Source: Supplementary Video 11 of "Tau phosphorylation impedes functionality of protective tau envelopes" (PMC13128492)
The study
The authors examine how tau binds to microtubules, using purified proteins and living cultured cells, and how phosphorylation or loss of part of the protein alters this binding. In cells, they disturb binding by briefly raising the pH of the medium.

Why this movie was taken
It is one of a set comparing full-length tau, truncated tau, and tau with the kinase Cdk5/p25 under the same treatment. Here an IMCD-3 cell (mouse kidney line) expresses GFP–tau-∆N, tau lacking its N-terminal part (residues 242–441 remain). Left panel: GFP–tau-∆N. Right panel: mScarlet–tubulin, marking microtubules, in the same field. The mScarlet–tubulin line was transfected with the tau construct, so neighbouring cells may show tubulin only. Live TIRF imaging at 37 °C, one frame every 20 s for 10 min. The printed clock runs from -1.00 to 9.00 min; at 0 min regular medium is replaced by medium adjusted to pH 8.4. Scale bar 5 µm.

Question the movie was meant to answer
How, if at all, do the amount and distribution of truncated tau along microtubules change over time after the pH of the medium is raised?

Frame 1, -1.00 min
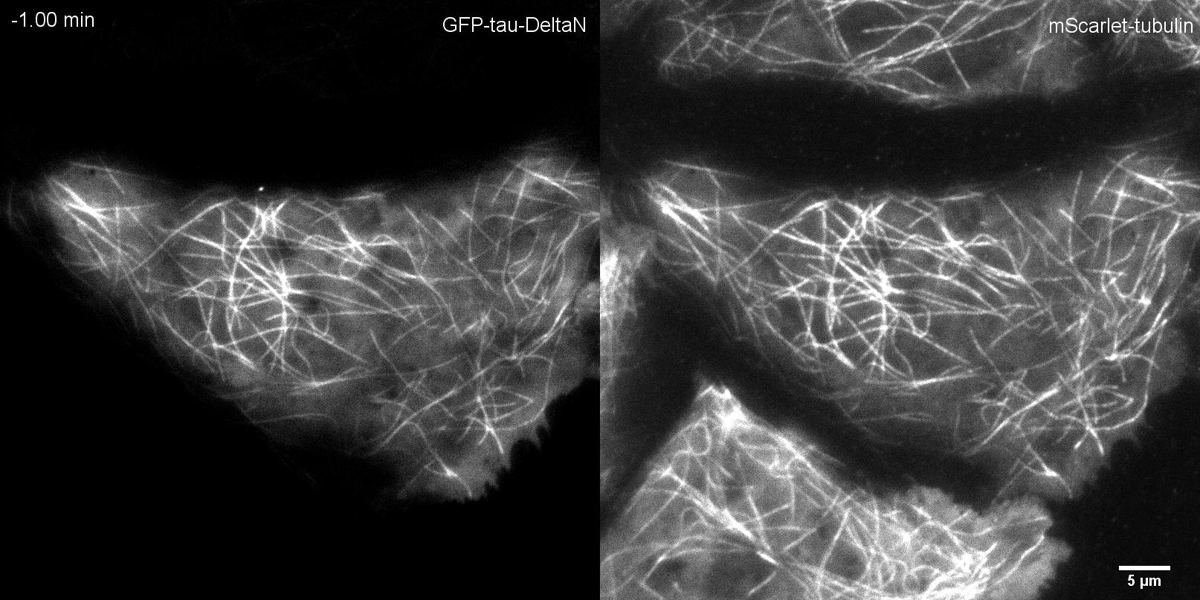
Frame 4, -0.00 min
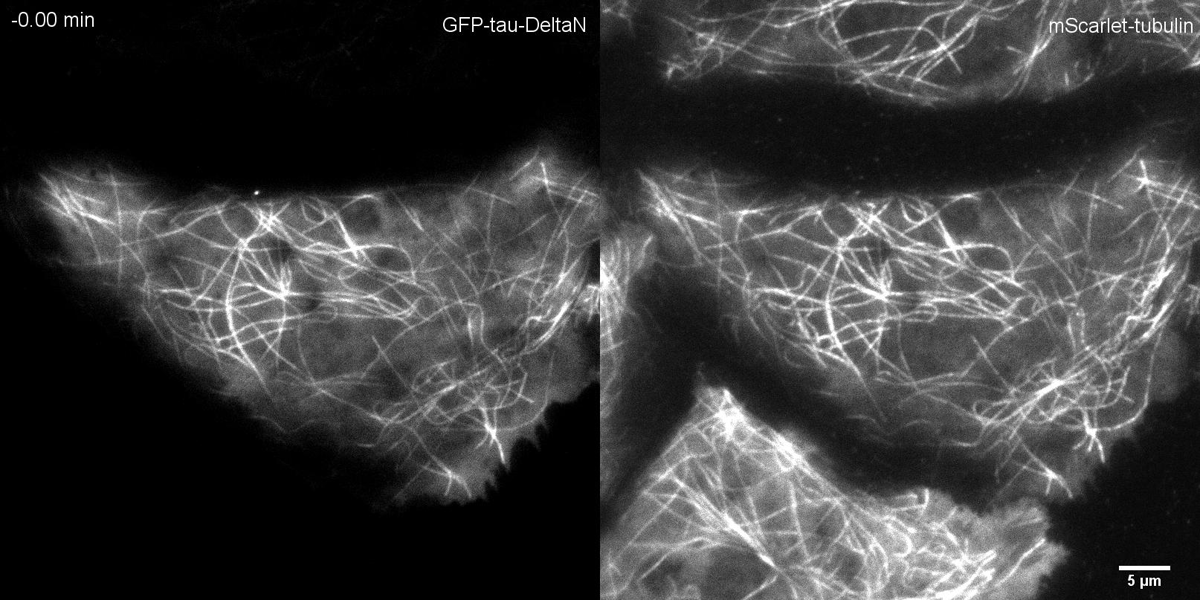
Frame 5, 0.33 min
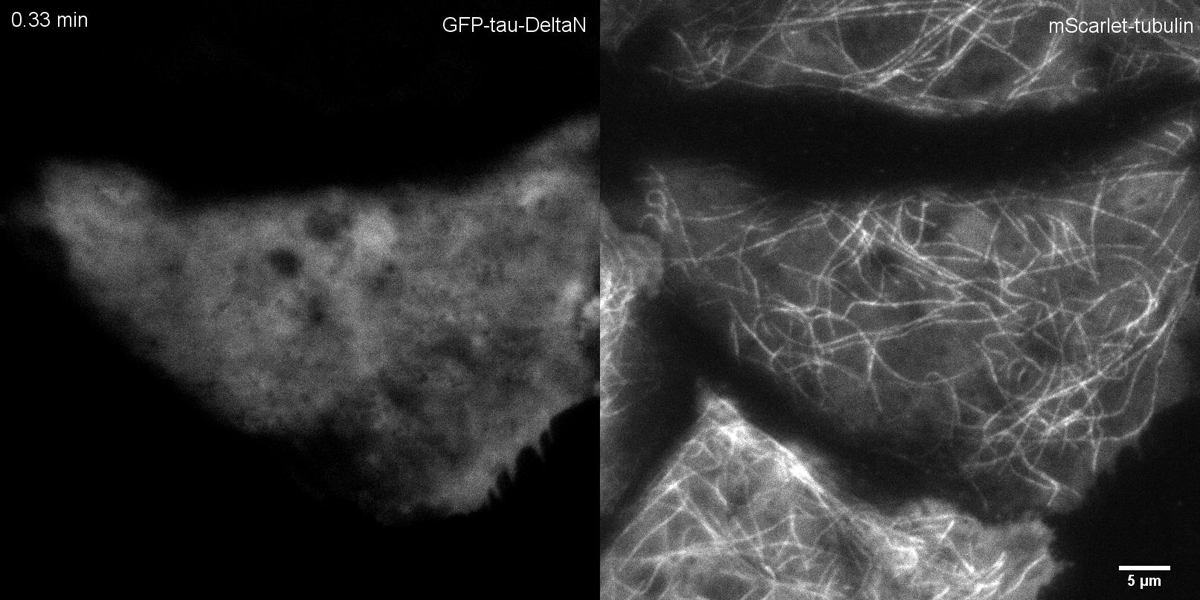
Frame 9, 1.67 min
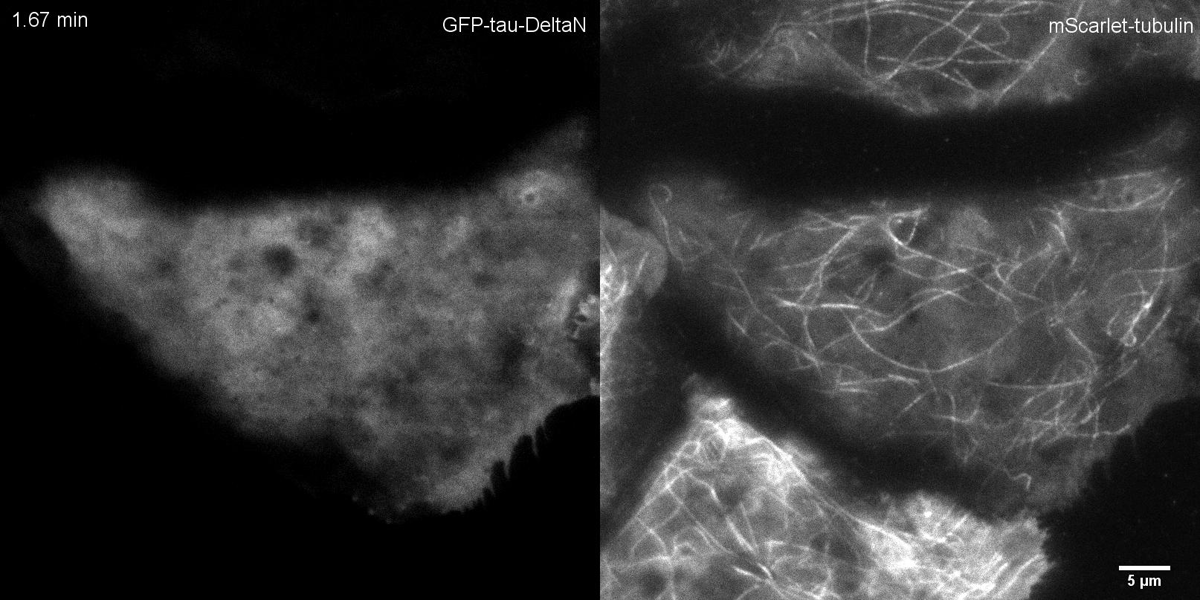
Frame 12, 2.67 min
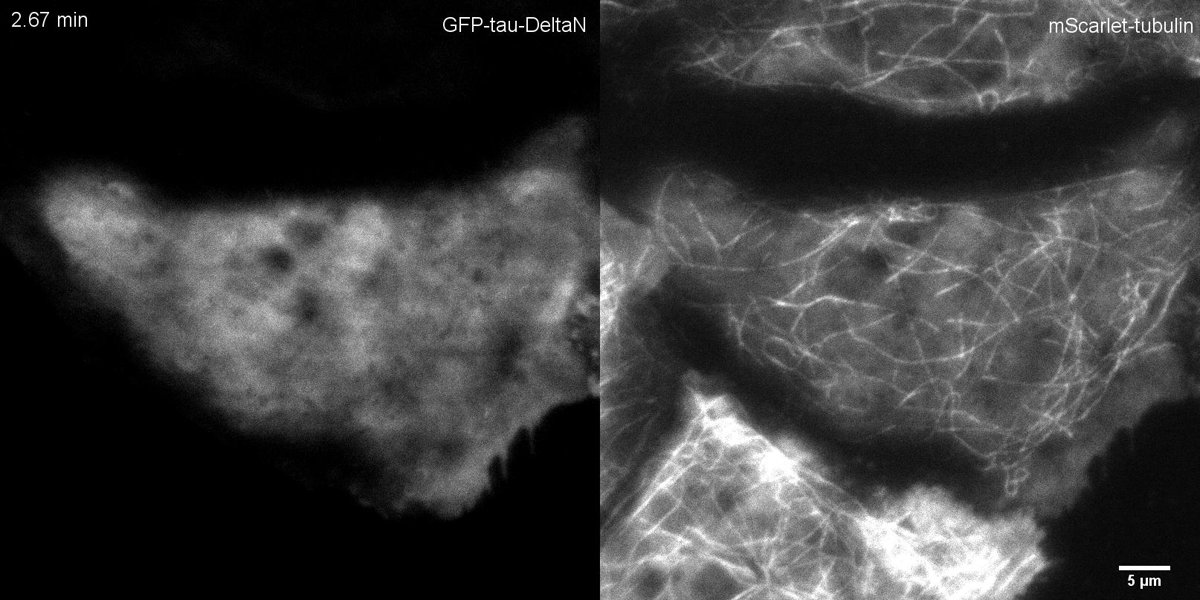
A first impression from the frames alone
Truncated tau leaves every resolvable microtubule within one 20 s interval while the lattice survives. Seen: tau traces the network in frame 4 and is only haze in frame 5, with no retained segments, although many sharp tubulin filaments remain. Known: tau's repeats bind acidic tubulin partly by charge and carry pH-sensitive histidines. Inference: without the N-terminal and proline-rich regions there is no cooperative population to delay release, so the balance flips almost like a switch. The order of release is hidden by the frame rate.

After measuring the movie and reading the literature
Truncated tau falls off microtubules after alkaline medium
After the medium was made alkaline, a shortened tau was gone from nearly every visible microtubule in the one cell filmed by the next picture, as the paper already reports; the gap between those two pictures may have been longer than the printed 20 seconds.

What cannot be tested comes first: there is one movie of truncated tau, no frame between 4 and 5, no mock exchange in cells and no cytosolic pH. Cause and speed are therefore not settled by these pixels.

What is seen is clear. In the one cell, 74 of 75 resolvable microtubule segments carry at least a quarter of the typical tau signal before the alkaline medium, and 0 of 73 do in the next frame. Only 1 of 73 keeps even a short bright stretch. Tubulin filaments stay sharp in that frame, on/off ratio 1.83 against 1.11 for tau. The same count finds retained tau in the other two cells: 32 of 54 segments with full-length tau and 33 of 99 with tau plus Cdk5, visible as patches.

Three parts of the first reader's wording are too strong. About 4% of the signal remains, aligned with tubulin and following the moving network rather than a fixed texture. The network itself dims, by over a third in this cell and about a sixth in its neighbours; some of that may be GFP bleed into red. And the 20 s is doubtful. The field jumps 11 pixels and, once registered, the network has changed as much as in five or more ordinary frames, in all three pH movies. Dimming, noise and blur do not reproduce that. Imaging may have paused, or the exchange may have rearranged or refocused the network. Nothing here shows a switch.

The best explanation is the authors': truncated tau binds singly and turns over in seconds, so nothing holds it when affinity falls. FRAP and the lack of envelopes in vitro agree. But the deletion also removes the proline-rich region and binding starts weaker, and by mean signal tau-Cdk5 loses nearly as much (20% left, against 26% for full-length). Lower affinity and lost cooperativity are thus not separated. Repeat charge and histidines were not tested.

The paper reports the finding: uniform and full removal without patches, explained by noncooperative binding, shown in this very cell and a second and plotted in Fig. 4b. The supplementary PDF holds only legends. The nearest independent paper opened, PMC13619133, finds faster dissociation and no envelopes for hyperphosphorylated tau. What remains beyond print is a faint residue and a caution about timing, both minor.

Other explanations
1. Lower affinity alone. For: weaker starting binding, proline-rich region deleted. Against: tau-Cdk5 is also weaker than control yet retains bright stretches in 44/99 segments. About 40%, overlapping the main reading.
2. Release took longer than 20 s, hidden by a pause at medium exchange. For: 11 px jump, network changed by five or more ordinary frames in 3 of 3 pH movies, not reproduced by dimming, noise or blur. Against: Methods state 20 s frames and measurement within 20-40 s; a real shock-induced rearrangement or a different focal plane would look the same. About 55%.
3. Focus, display or GFP-brightness artefact as main cause. For: stage jump, dimmer tubulin, GFP mean drop. Against: sharp tubulin in the same frame, patches retained in the other two cells, gradual recovery. Under 5%.
4. Microtubule loss as main cause. For: tubulin contrast falls more in the transfected cell. Against: tubulin on/off ratio is still 1.83 where tau is 1.11. Under 3%; a contribution is possible.
5. Exchange itself, at unchanged pH. For: no cellular mock control found. Against: the paper cites prior pH sensitivity of tau. About 10%.

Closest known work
PMC13128492 (source, opened): same cell, same result, same explanation. Left over: the faint tubulin-following residue and the apparent time gap; Fig. 4b already plots non-zero density, so only the gap is unmentioned. PMC13619133 (opened): nearest independent paper; hyperphosphorylated tau forms no envelopes and dissociates faster, in vitro and in neurons; it cites the source for discontinuous tau at elevated pH and Tan 2019 for repeats plus proline-rich region plus C-terminus as the minimum for cooperative binding. It differs in using phospho-variants, without truncation or a pH pulse. PMC13714281 (not opened, abstract opening only): phosphorylation pattern and cooperativity. The histidine-pH link was not found by search and rests on memory.

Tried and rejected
Tubulin bleed into GFP as source of the residue: rejected, neighbours show none. Fixed texture as its source: made unlikely by its fading on later frames' tubulin. Saturation: under 0.5% of cell pixels in the main movie. Dimming, noise or blur as reason for the 4->5 decorrelation: rejected by simulation; a different focal plane was not simulated. Fixed-threshold ridge counts not used as polymer loss. Unregistered correlation (-0.03) replaced after the jump was found. GFP bleed into red is not excluded, though tubulin keeps falling in frames 5-9 while GFP rises slightly.

